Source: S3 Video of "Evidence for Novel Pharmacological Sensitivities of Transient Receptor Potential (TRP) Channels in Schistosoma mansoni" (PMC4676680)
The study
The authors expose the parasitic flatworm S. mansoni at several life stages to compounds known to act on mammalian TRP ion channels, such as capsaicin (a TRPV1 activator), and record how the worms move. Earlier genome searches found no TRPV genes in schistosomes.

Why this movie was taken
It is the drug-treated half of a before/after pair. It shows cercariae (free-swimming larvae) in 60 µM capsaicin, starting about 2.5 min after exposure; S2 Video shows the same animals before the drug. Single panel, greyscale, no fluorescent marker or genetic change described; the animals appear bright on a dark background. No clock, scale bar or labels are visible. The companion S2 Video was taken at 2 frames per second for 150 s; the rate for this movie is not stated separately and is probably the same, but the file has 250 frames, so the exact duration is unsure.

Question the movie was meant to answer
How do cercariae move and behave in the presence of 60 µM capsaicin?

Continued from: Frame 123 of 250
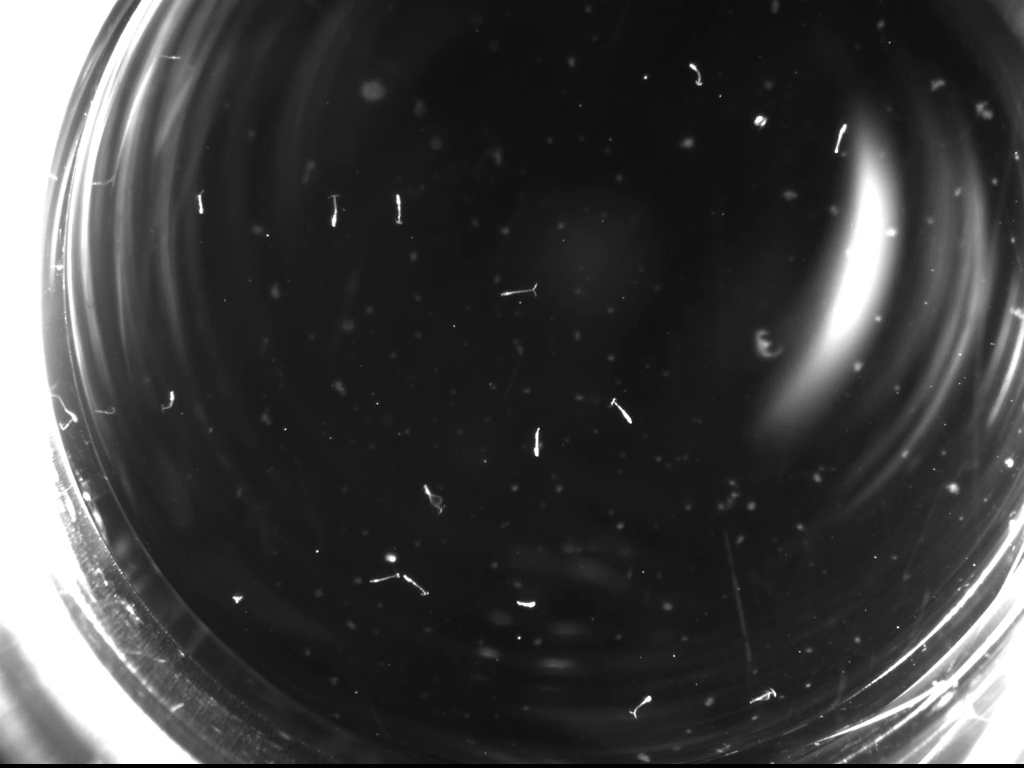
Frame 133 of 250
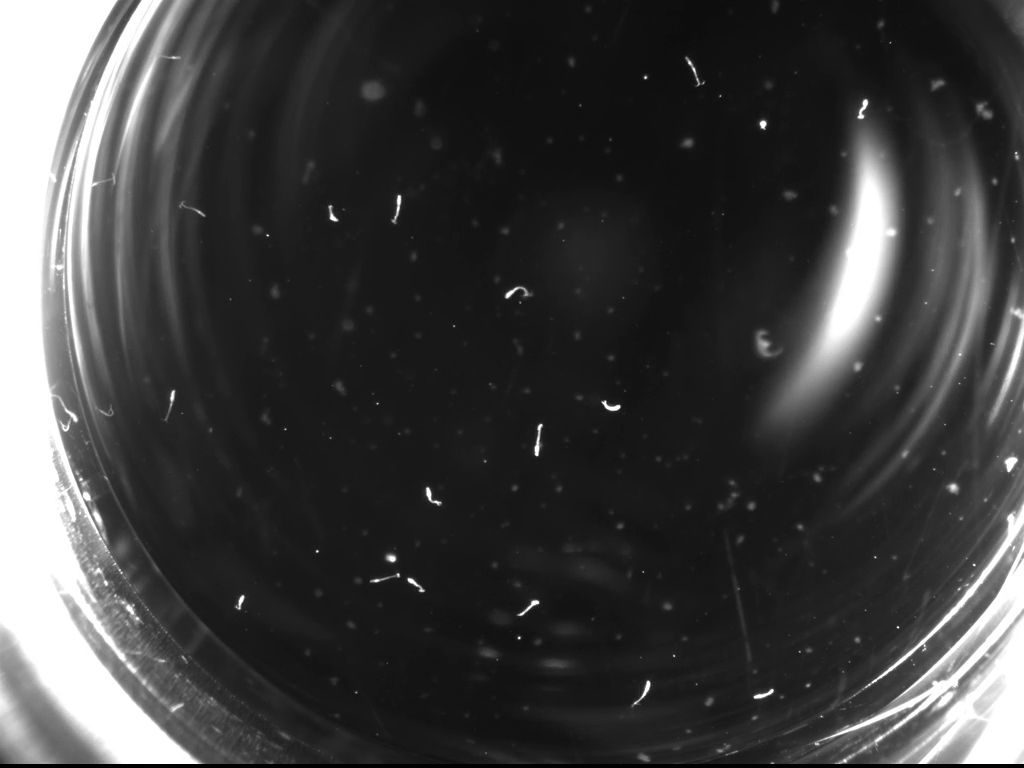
The cercariae still contract vigorously, but bending and length change remain mostly in place. The larva between mid-dish and the lower glare beats in two short bouts separated by a straight posture with furcae spread, then ends shortened into a crescent less than a body length away. This animal can therefore restart quickly, so its poor travel is not simply a failure to begin beating. The mid-dish larva shortens, stretches thin, then arches almost where it began, consistent with the alternating longitudinal and circular muscle suggested earlier.

One abrupt relocation stands out: the larva beside the upper glare, still until now, beats in a single frame with its looped tail trailing the head, shifts about a body length toward its head end, then shortens by roughly half. Its earlier stillness was a pause, and one very brief bout is enough to carry it head first.

The compact top-right larva briefly shows a tapering tail before looking compact again, so it can unfold or tilt and is not locked in one posture. The larva below mid-dish and one of the lower-left pair barely change.

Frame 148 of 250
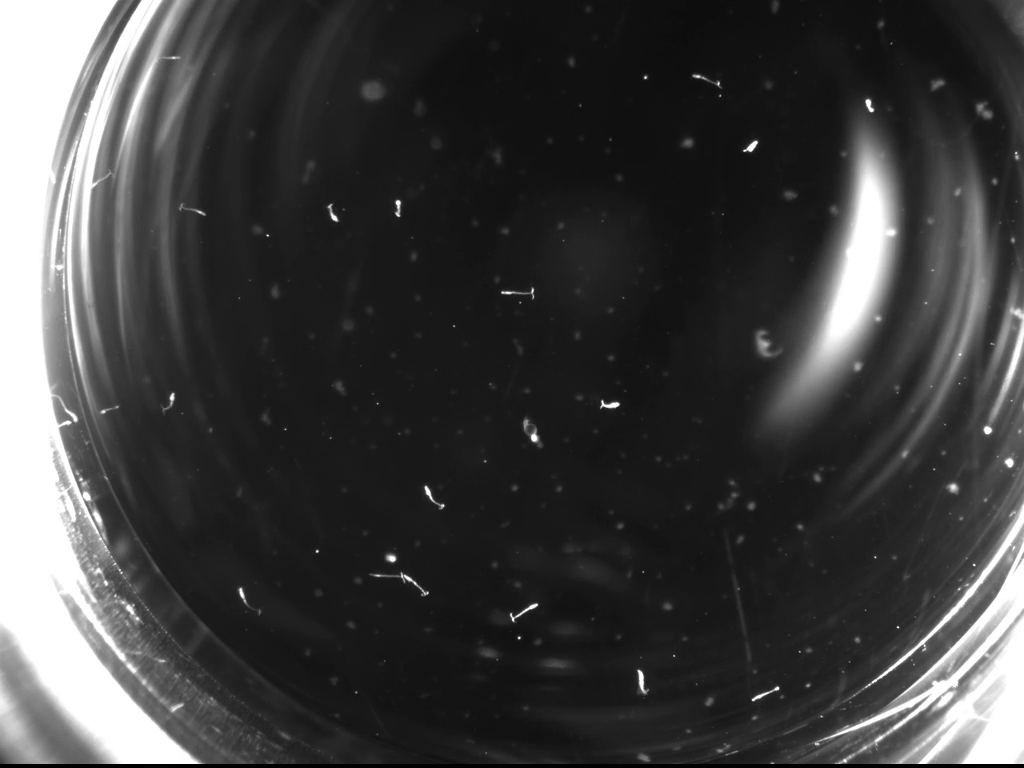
The cercariae go on contracting in place, but activity in one animal can give way to a complete pause. The mid-dish larva straightens from its arch and then rests with furcae spread, hardly moving for the remainder of the interval. Such ready relaxation again argues against lasting spasm, and resembles the resting posture of undrugged larvae.

The larva below it runs the opposite course. It stays straight, shortens slightly, then at the end fans its tail into a lens-shaped outline around a sharp head, so slow shortening can precede a beating bout as well as follow one. The larvae by the lower and upper ends of the glare repeatedly lengthen and shorten, and one at upper left of centre stretches, then recoils.

The compact top-right larva shifts roughly two-thirds of a body length, mainly in two abrupt steps with stillness between. Its outline doubles during the first step and flattens in the second, which suits brief tail strokes better than slow creeping. The top-edge larva mainly pivots, its tail blurring as it does so.

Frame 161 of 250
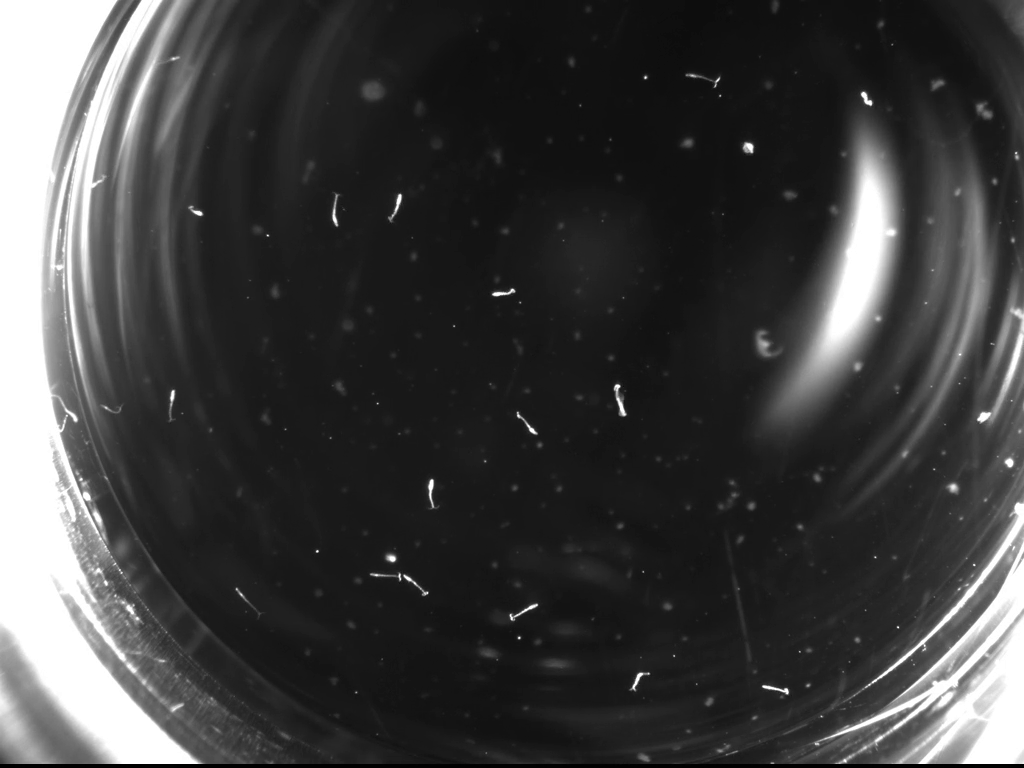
The cercariae run two kinds of contraction at different speeds, and neither carries them far. The left-hand larva near the lower rim shortens to a compact form, stretches, shortens and stretches again, with about four frames between the two shortenings (roughly 2.5 s). A tail beat instead blurs within one exposure. In other work, the tail's longitudinal muscle is striated and fast, while the body's is smooth and slower, so separate muscle groups probably contribute.

Both kinds alternate in one animal. The mid-dish larva's rest ends in a blurred bout, shifts it about half a body length head first, and is followed by straight posture and then shortening. The larva by the lower glare goes from shortened to beating, rests straight with furcae spread, then bends again, its head almost fixed throughout.

The larva below mid-dish stops fanning and stays straight, so its bout ended in relaxation. One near the lower rim hardly moves, and the compact top-right larva stays compact.

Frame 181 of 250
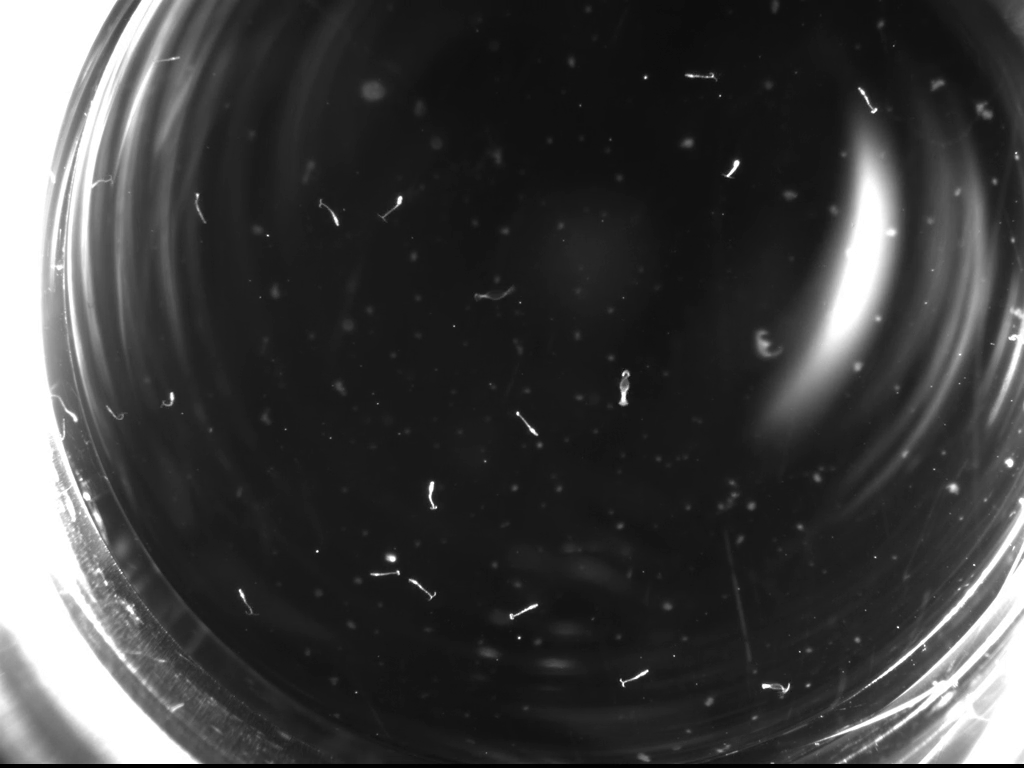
The cercariae still go from slow shortening into fast beating, and neither carries the clearly tracked animals beyond about a body length. The larva by the lower glare beats once at the start, lengthens, shortens, partly re-extends, shortens again and extends. About six frames, or 3.5 s, separate the two shortenings, so the body muscle works on a scale of seconds. It ends with a looped, blurred outline, its centre barely moved. The mid-dish larva also alternates between short and long before ending in a wavy blur. Body and tail muscles therefore both remain usable, and the circuits probably switch between them rather than failing.

The compact top-right larva gradually lengthens until head and furcae are distinct, moving less than a body length. Its posture was reversible, though tilting away from an end-on view could contribute.

The lower-left rim larva straightens and pivots, its right-hand neighbour finishes bent, and the animal below mid-dish stays straight. This continuing mixture shows no progressive paralysis here. The undrugged animals of S2 mostly swim or rest straight, so the share of stationary contraction does look raised.

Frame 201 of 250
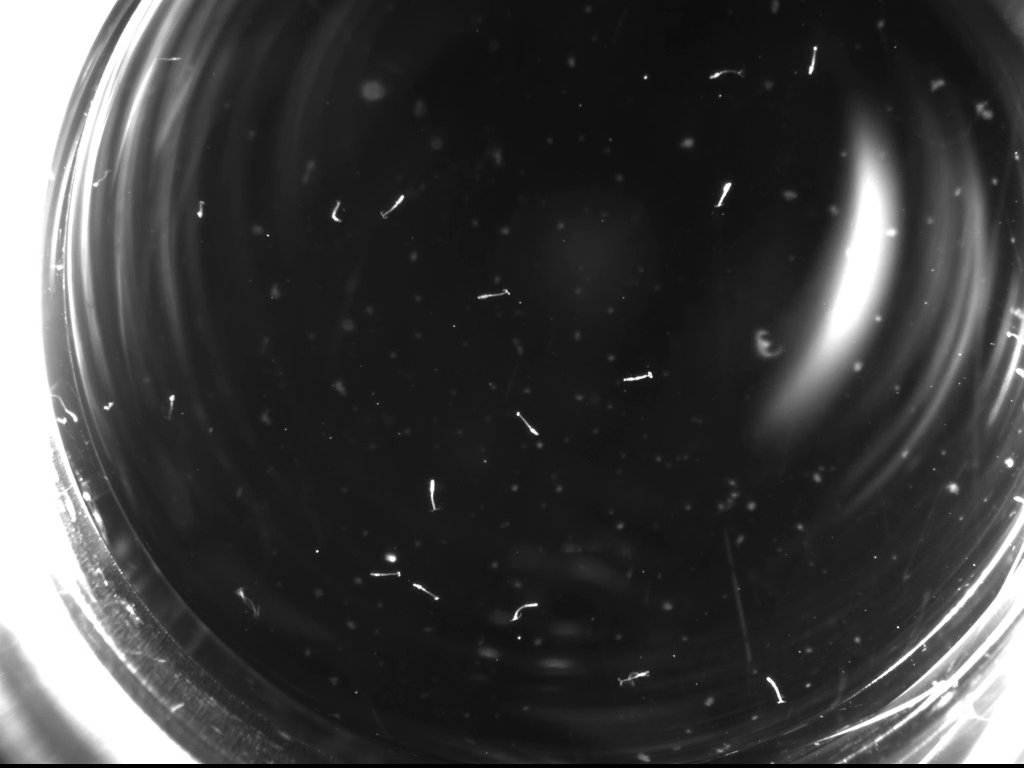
The cercariae can still travel quickly, but most beating bouts are spent in place. The larva beside the upper glare relocates about two body lengths within the first three frames; its outline is looped and blurred in two of them and the head leads, so this is a short head-first swim at roughly the speed of undrugged swimmers in S2. It then reorients, shortens and beats more, almost in place. What it lacks is duration rather than speed.

The larva by the lower glare loops, straightens, passes through compact and bent forms, beats again, arches and rests straight with furcae spread, less than a body length away. Such repeated restarting and relaxation argue against simple fatigue or lasting spasm; the thrust is probably poorly directed or too brief. The mid-dish larva passes from blurred beating through shortening to straight rest, hardly displaced.

The formerly compact top-right larva holds its place, then shifts nearly a body length furcae first, mostly within four frames and around one visible beat, so a swimming stroke carries it. The larva below mid-dish remains straight, a long pause that could be rest or local inhibition.

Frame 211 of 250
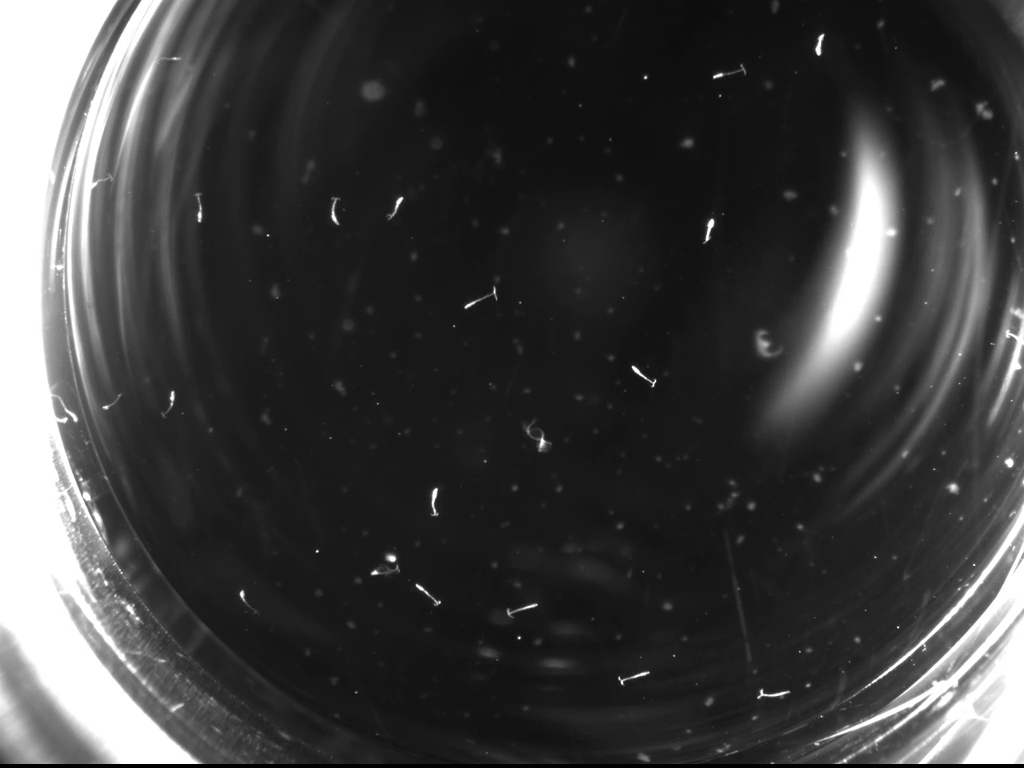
The longest pause followed in these cercariae now ends in a full beating bout. The larva below mid-dish, straight in every interval since frame 161, blurs into loops at the last moment. About 30 s of stillness was therefore reversible and probably reflected quiet motor circuits rather than lost excitability or exhausted glycogen. Its head end swings too, so firm sucker attachment is unlikely during this bout.

Its neighbours show how unevenly beating becomes travel. The formerly compact top-right larva moves just over a body length furcae first, mostly around one bout, whereas the larva beyond the upper end of the glare beats and is hardly displaced. The mid-dish larva beats, shortens, re-extends and beats again, yet gains only about half a body length head first. The one by the lower glare shortens, re-extends, beats and rotates, then shortens and re-extends, nearly in place. The larva near the lower right rim hooks and swings through a large turn. Tail drive persists late in the movie, with no sign of progressive paralysis.

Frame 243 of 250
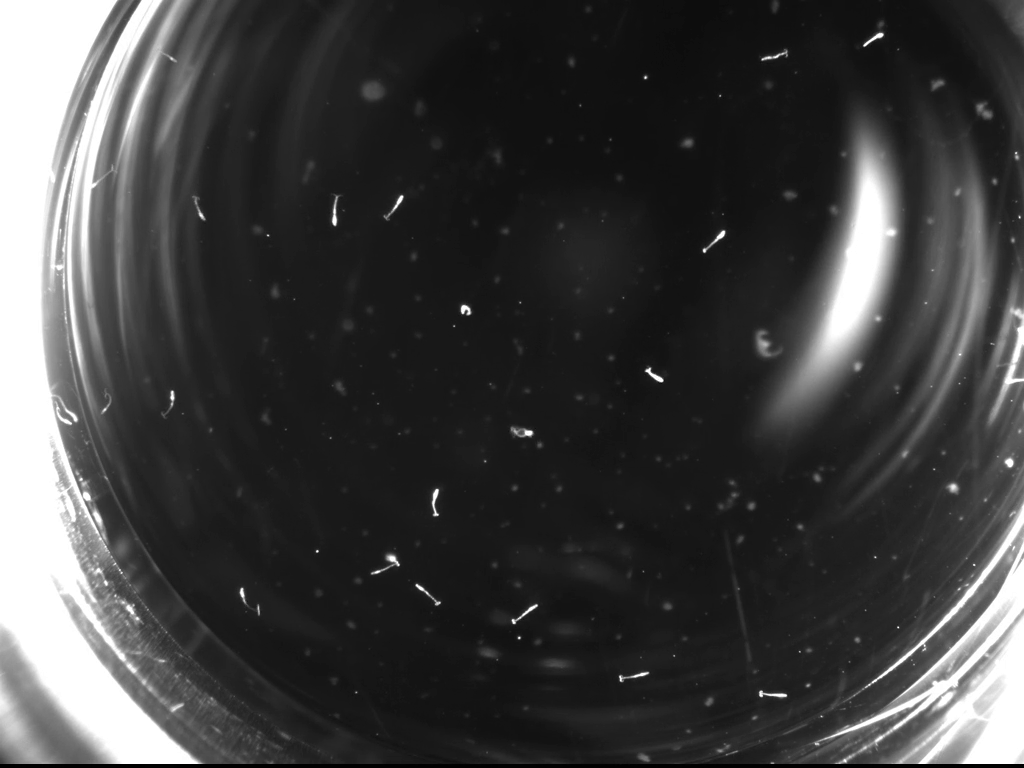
Late in capsaicin, the cercariae still beat, relax and shorten in place, with no advance toward paralysis. The larva below mid-dish rests straight for about 10 s after its looping bout, then hooks, beats again in a chain of crossing loops, shortens, re-extends and forms a compact loop, less than a body length away. Ending a long pause therefore restored repeated bouts but not swimming. The mid-dish larva has two blurred bouts, then shortens and re-extends several times before curling into a tight hook, about half a body length on, probably as longitudinal muscle contracts more on one side. The one by the lower glare beats several times, swings round, and shortens repeatedly.

Travel persists at the top edge: one larva beats through three successive frames and relocates over a body length head first. Its neighbour gains about as much furcae first, in small steps around brief beats seen several times, so its own strokes rather than flow probably carry it. Two animals in the lower group barely change. The drug thus spares tail drive, but no animal here sustains the long looping runs seen before the drug in S2.

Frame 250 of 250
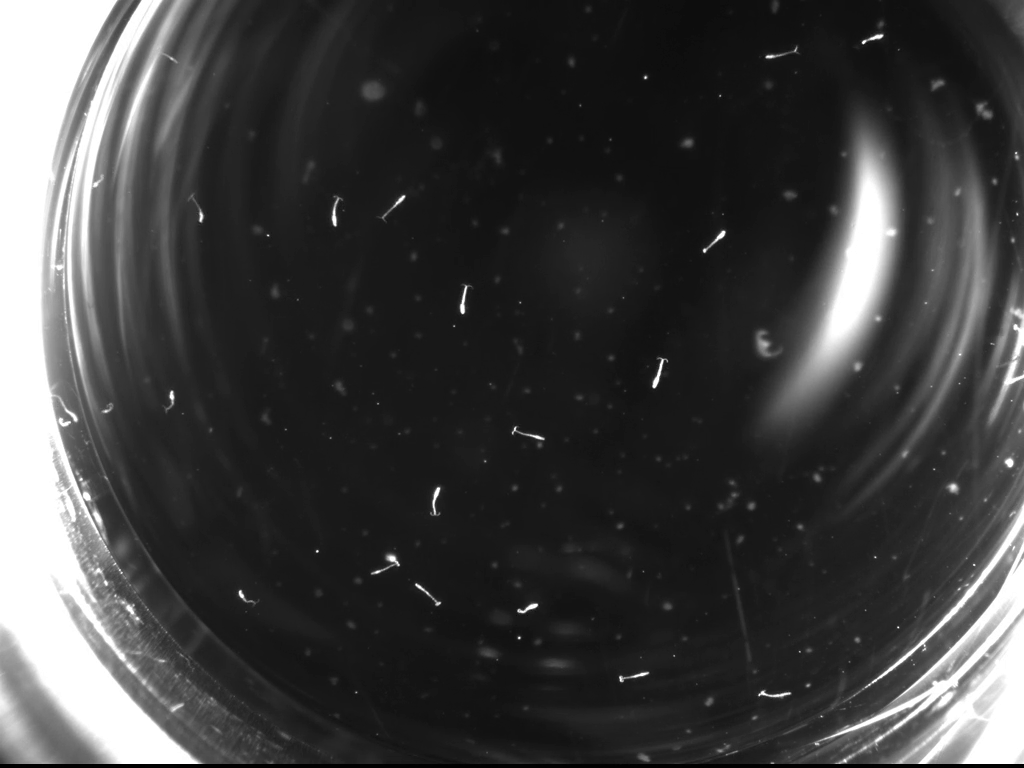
The cercariae end the movie still able to beat, shorten and relax, and three central animals settle into rest without travelling. The larva below mid-dish goes from its compact loop into crossing loops for two frames, then lies straight with furcae spread, less than half a body length away. The one by the lower glare blurs in a single frame, turns about 70 degrees and rests likewise. The mid-dish larva uncurls from its tight hook and straightens with no resolved beat, so the hook was a reversible, one-sided contraction.

Above and left of them, one larva fans its tail around a sharp head and later bends, and one at the top edge beats briefly. Several hardly change.

Over the whole movie, the animals in 60 µM capsaicin contract often but travel poorly, without progressive paralysis or visible tail loss. Before the drug, in S2, about half of the sampled animals swim clear of their own position from one frame to the next; here almost none do. Without TRPV genes, another target must mediate any drug effect. In adult worms, capsaicin hyperactivity needs the TRPA1-like channel SmTRPA [PMC5963811], a likely candidate here, but the movie cannot identify it, and no vehicle control is shown.

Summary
A cercaria swims when motor circuits drive fast, alternating bends of its forked tail; slower muscles change body length. The file appears to drop every sixth frame of a 2 frames per second recording, so its 250 frames cover about 150 s, starting roughly 2.5 min into capsaicin.

The cercariae began as scattered animals with heads and tails joined (frame 1). By frame 13 (about 7 s) some tails beat too fast to resolve, and the mid-dish larva had travelled two body lengths furcae first. Central animals then often lengthened and shortened in place, with 2.5 to 3.5 s between successive shortenings in two measured cases. Fast bouts, slow shortening and straight rest with spread furcae kept alternating in the same animals. Most bouts lasted one to three frames and moved an animal less than about a body length, although one near the upper glare covered about two lengths head first within three frames before frame 201 (120 s). A larva straight since before frame 161 beat again at frame 211, after more than 30 s. At frame 250 three central animals were resting straight. I saw no tail loss and no progressive paralysis.

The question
In 60 µM capsaicin, these cercariae remain motile but almost stop sustained swimming. Much of their activity is beating, bending, shortening and stretching with little travel, as in the notes for frames 58, 75, 112 and 161. The undrugged dish in S2 differs strongly: swimmers beat in frame after frame, tail first, in loops and circles, covering about a body length per frame (near two per second) for runs of up to at least 17 frames. About 46% of sampled animals there left their own footprint by the next frame, against 0.1% in capsaicin. Animals resting in S2 mostly hold straight, so the stationary writhing is not just ordinary rest. Propulsion is not abolished: relocations before frames 58, 95 and 201 show usable strokes at near-normal speed, often head first. The deficit is in keeping a bout going and in its direction, and the recoveries at frames 211 and 250 argue against lasting spasm or paralysis. A later paper by the same group describes this response as disrupted, "confused" swimming [PMC5963811].

S2 is a before-drug recording, not a vehicle control, so solvent, handling and elapsed time are not excluded. The movie also cannot identify the drug's target. In adults, capsaicin hyperactivity is eliminated by knockdown of the TRPA1-like channel SmTRPA, which responds to capsaicin when expressed in mammalian cells [PMC5963811]; whether it acts in cercariae is not shown here.

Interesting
1. One upper-left larva keeps its head in nearly the same place throughout, within about a third of a body length, while its body shortens and its furcal end swings repeatedly. A sucker may be gripping the dish, as when searching skin. Confidence is moderate; a trapped animal could look similar. Side-view imaging and a non-stick dish would test this.

2. The mid-dish larva ends about six body lengths from its start. About two come from its opening furcae-first launch; most of the rest comes from short head-first steps, typically at brief bouts. The larva by the glare also repeatedly swims head first, whereas S2 swimmers go tail first. Capsaicin may bias the direction of the bending wave. Confidence is moderate, as identity relies on tracking. High-speed imaging with and without drug would test it.

3. Slow shortening often comes just before or after beating. Separate circuits for body and tail may switch, and capsaicin could bias that switch. Confidence is low. High-speed recordings over a dose series could measure switching; knockdown of SmTRPA in an accessible stage, or channel blockers in cercariae, could probe the target.

